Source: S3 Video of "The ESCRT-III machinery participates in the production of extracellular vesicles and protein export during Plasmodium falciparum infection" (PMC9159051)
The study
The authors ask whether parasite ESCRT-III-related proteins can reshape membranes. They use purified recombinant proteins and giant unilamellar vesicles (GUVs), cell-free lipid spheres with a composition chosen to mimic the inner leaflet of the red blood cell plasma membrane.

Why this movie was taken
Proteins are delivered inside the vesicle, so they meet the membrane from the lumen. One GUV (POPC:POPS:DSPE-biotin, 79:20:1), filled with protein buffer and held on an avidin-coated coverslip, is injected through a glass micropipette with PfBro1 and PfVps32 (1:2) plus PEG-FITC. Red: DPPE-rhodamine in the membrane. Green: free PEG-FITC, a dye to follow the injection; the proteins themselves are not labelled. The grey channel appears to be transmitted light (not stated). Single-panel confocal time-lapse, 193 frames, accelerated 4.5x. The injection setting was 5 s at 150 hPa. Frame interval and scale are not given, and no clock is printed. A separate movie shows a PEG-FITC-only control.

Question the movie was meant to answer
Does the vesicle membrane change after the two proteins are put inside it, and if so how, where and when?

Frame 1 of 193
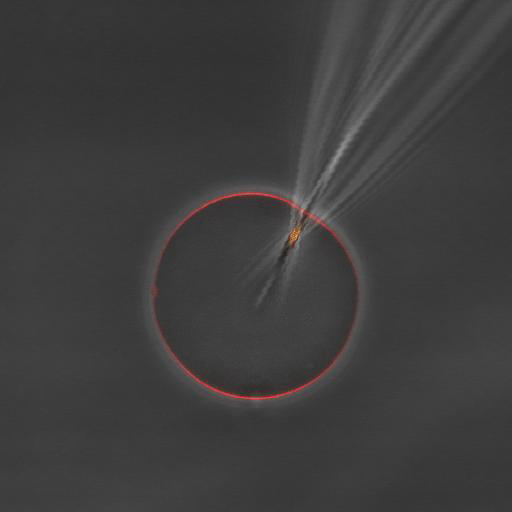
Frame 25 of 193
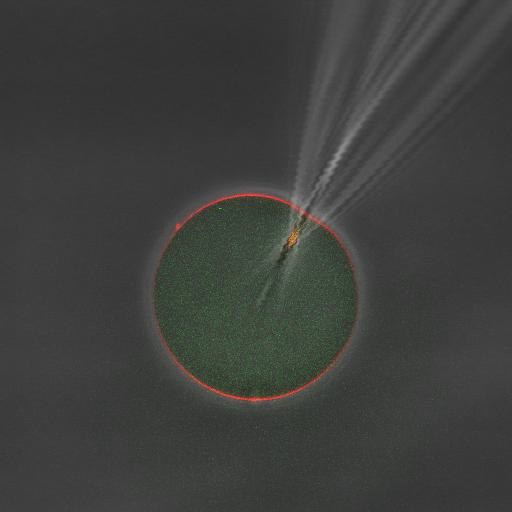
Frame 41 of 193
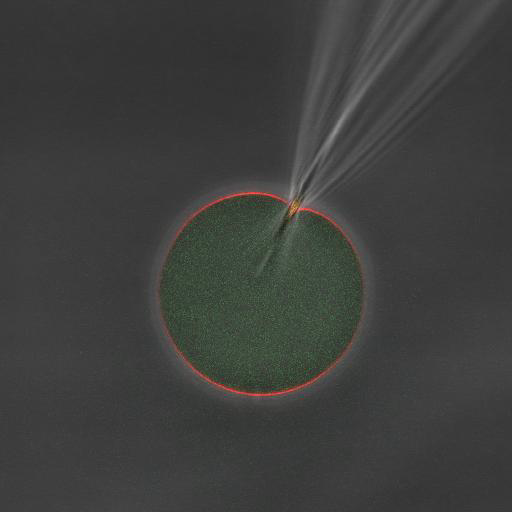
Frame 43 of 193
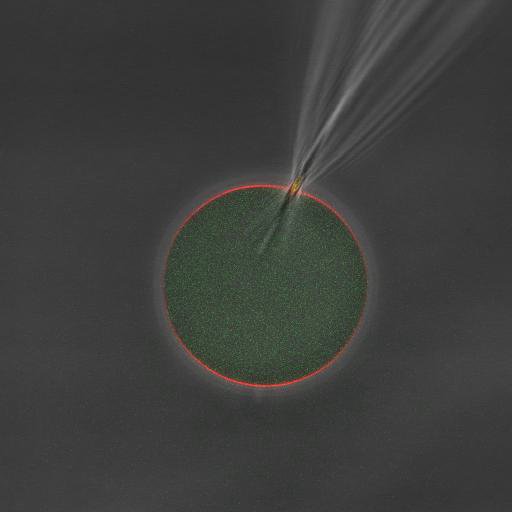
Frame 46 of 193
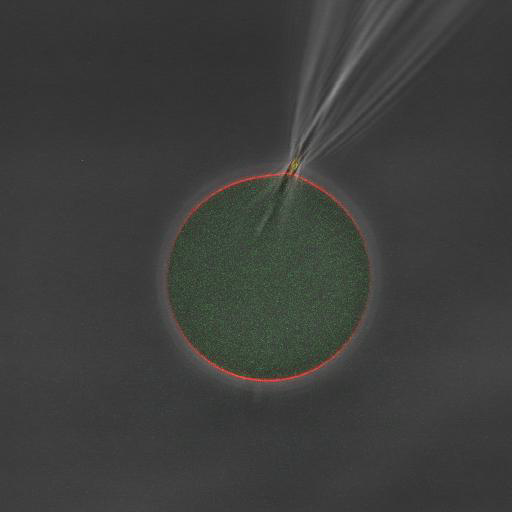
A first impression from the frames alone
Late outer bodies recur close to the rim positions of spots seen before or soon after injection. In frames: a spot lies on the far flank near mid-height at frame 1 and again at about 50-57. A spot lies on the upper far-side shoulder at about 25-33. Note 1 records a faint one on the wall facing the jet by frame 25. Later bodies occupy nearly the same sectors: the chain or cluster on the far-side upper shoulder (121-193, by eye within about 10 degrees of the frame 25-33 spot), the body opposite the pipette (110-176), and the far-flank body, back near mid-height at 176-193. The only late site without an early counterpart is the shoulder body that appears at withdrawal. Inference: a few lipid satellites may have been attached near these sites from the start, hidden above or below the plane, and later come into view or grow. The alternative is that budding is nucleated at pre-existing lipid defects. Either reading changes how the movie is used as evidence for new budding. Chance overlap is possible because there are few sites and the vesicle may have rolled.

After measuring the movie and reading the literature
Some vesicle "buds" may predate the protein injection
In the one injected artificial vesicle shown, a faint lipid spot was already on the membrane before injection, and seven of eight tracked spot episodes later faded out, so a spot appearing in this single thin image plane does not prove that the proteins had just made it; that spots return to the same places is only weakly supported.

What cannot be tested comes first: no z-stack of this vesicle is published and no second protein-injection movie exists. Everything here concerns one vesicle, and the cause of each spot's appearance is inferred.

The movie is offered as evidence that two malaria proteins, placed inside a vesicle, make it bud outward. The reader asked whether those buds lie where spots had already been seen.

The early spots are real. One of the three early sites, the flank, is occupied in frame 1 at eight times noise, before dye enters. The shoulder spot and the weaker spot facing the jet were first seen after dye entry.

The positional match is weak. All three early sites have a late body within 3, 6 and 14 degrees (p 0.03 to 0.05; 0.005 to 0.02 with averaged angles). But asked the other way, late bodies are no closer to early sites than chance (p about 0.3), and three of six have no counterpart. Bodies drift, the vesicle was pulled and re-poked between, and the late shoulder cluster is about ten times brighter than the early spot. I do not accept positional memory as shown.

What survives is a narrower point. Of eight tracked episodes, seven fade before the movie ends and four dim and come back. Bodies that the paper describes as staying attached thus leave and re-enter view. Movement through a thin optical slice is the likeliest cause, so first appearance here is not a reliable birth time. I tested whether bodies arrive full-sized: six of seven measurable episodes have at least 79 percent of their bright area when first dimly seen, but five of seven are somewhat smaller, and growth completed within about five frames would look the same. My earlier reading of a "haze" narrowing into focus did not survive background subtraction.

Protein-driven budding is not refuted. Late bodies are more numerous and larger, the dye-only control is bare after withdrawal, and the paper counts about four buds per vesicle against none elsewhere. One of six late bodies arises at pipette withdrawal, where pinching is a rival. Whether bodies contain dye is unreadable in this file.

The paper says a z-stack checked vesicles first, yet its example of a selected vesicle carries a bright bump, and Fig 5a's injection panel shows unmarked spots. The nearest known statement is in a later ESCRT paper that names pre-existing buds as a confounder; attached lipid debris on PVA-grown vesicles is also known. What is left is an ordinary but useful caveat applied to this movie.

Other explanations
(1) Mostly genuine new protein-driven budding, plus one or two incidental early spots: about 45%; compatible with later out-of-plane motion. For: rise in number and size, bare S2, Fig 5b (about 4 buds per vesicle against 0; four vesicles per condition). Against: no slow growth from a point was resolved; a pre-injection spot exists.
(2) Budding nucleated or enlarged at pre-existing defects: about 10%. For: 3 of 3 early sites matched, slow shoulder body. Against: reverse p about 0.3; vesicle moved, re-poked and deformed in frames 39-80.
(3) Chance overlap of angles, as the account of the matches alone: about 65%. For: match is one-directional, 3 of 6 late bodies unmatched, post hoc. Against: forward p 0.005-0.05.
(4) Lipid pinched off by the pipette: plausible for 1 of 6 late bodies, the 68 deg one at withdrawal (frames 78-80); does not explain the pre-injection spot.
(5) Noise or compression: excluded for the early shoulder and frames 52-58 flank spots; for frame 1 unlikely, since Fig 5a seems to show a faint thickening there.

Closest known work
Nearest: PMC9800321 (opened by passages; Entamoeba ESCRT-III): says the initial internal/external structures of vesicles in bulk experiments are unknown and follows single vesicles to remove the effect of pre-existing buds from growth and harvesting. Same: the caveat. Left as new: only that it applies to this Plasmodium injection movie, with a spot seen before injection and fades measured; outward rather than inward bodies.
PMC5303729 (opened by passages): PVA-swollen giant vesicles can carry small attached lipid debris after harsh detachment. Same: PVA growth, attached lipid. Differs: no protein, no injection.
PMC5838018 (opened by passages): ESCRT-III inward buds with buffer control; does not address this.
PMC9364335, PMC8231826 (opened by passages): nothing on attached bodies found. PMC7441142, PMC4021875 (not opened; abstract openings): pipette manipulation makes vesicles inside giant vesicles.

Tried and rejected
Dye inside late bodies (expected in new buds from a dye-filled lumen): first pass gave about 0-1.6 green excess against 13 in the lumen, but the red rim alone shifts green excess from -12 to +9 before injection, body cores vary from -3 to 11, and spiked-in dye changes values by amounts comparable with that bias: inconclusive.
My first draft cited a "haze" of 5.2 deg narrowing to 2.1 deg as focus entry. Withdrawn: the same measure gives 5.6-5.8 deg before any body is there (frames 112-116), so that width is largely background. Repeated with background subtracted, the shoulder body is only slightly wider when dim (9.6 versus 8.8 px) and smaller in area (47.7 versus 60.4).
Joining flank bodies, or withdrawal and right bodies, into single tracks: gaps (60-72, 128-165, 125-171) and a 20-30 deg jump; not claimed. Rigid in-plane rotation rejected: bodies drift in opposite directions.

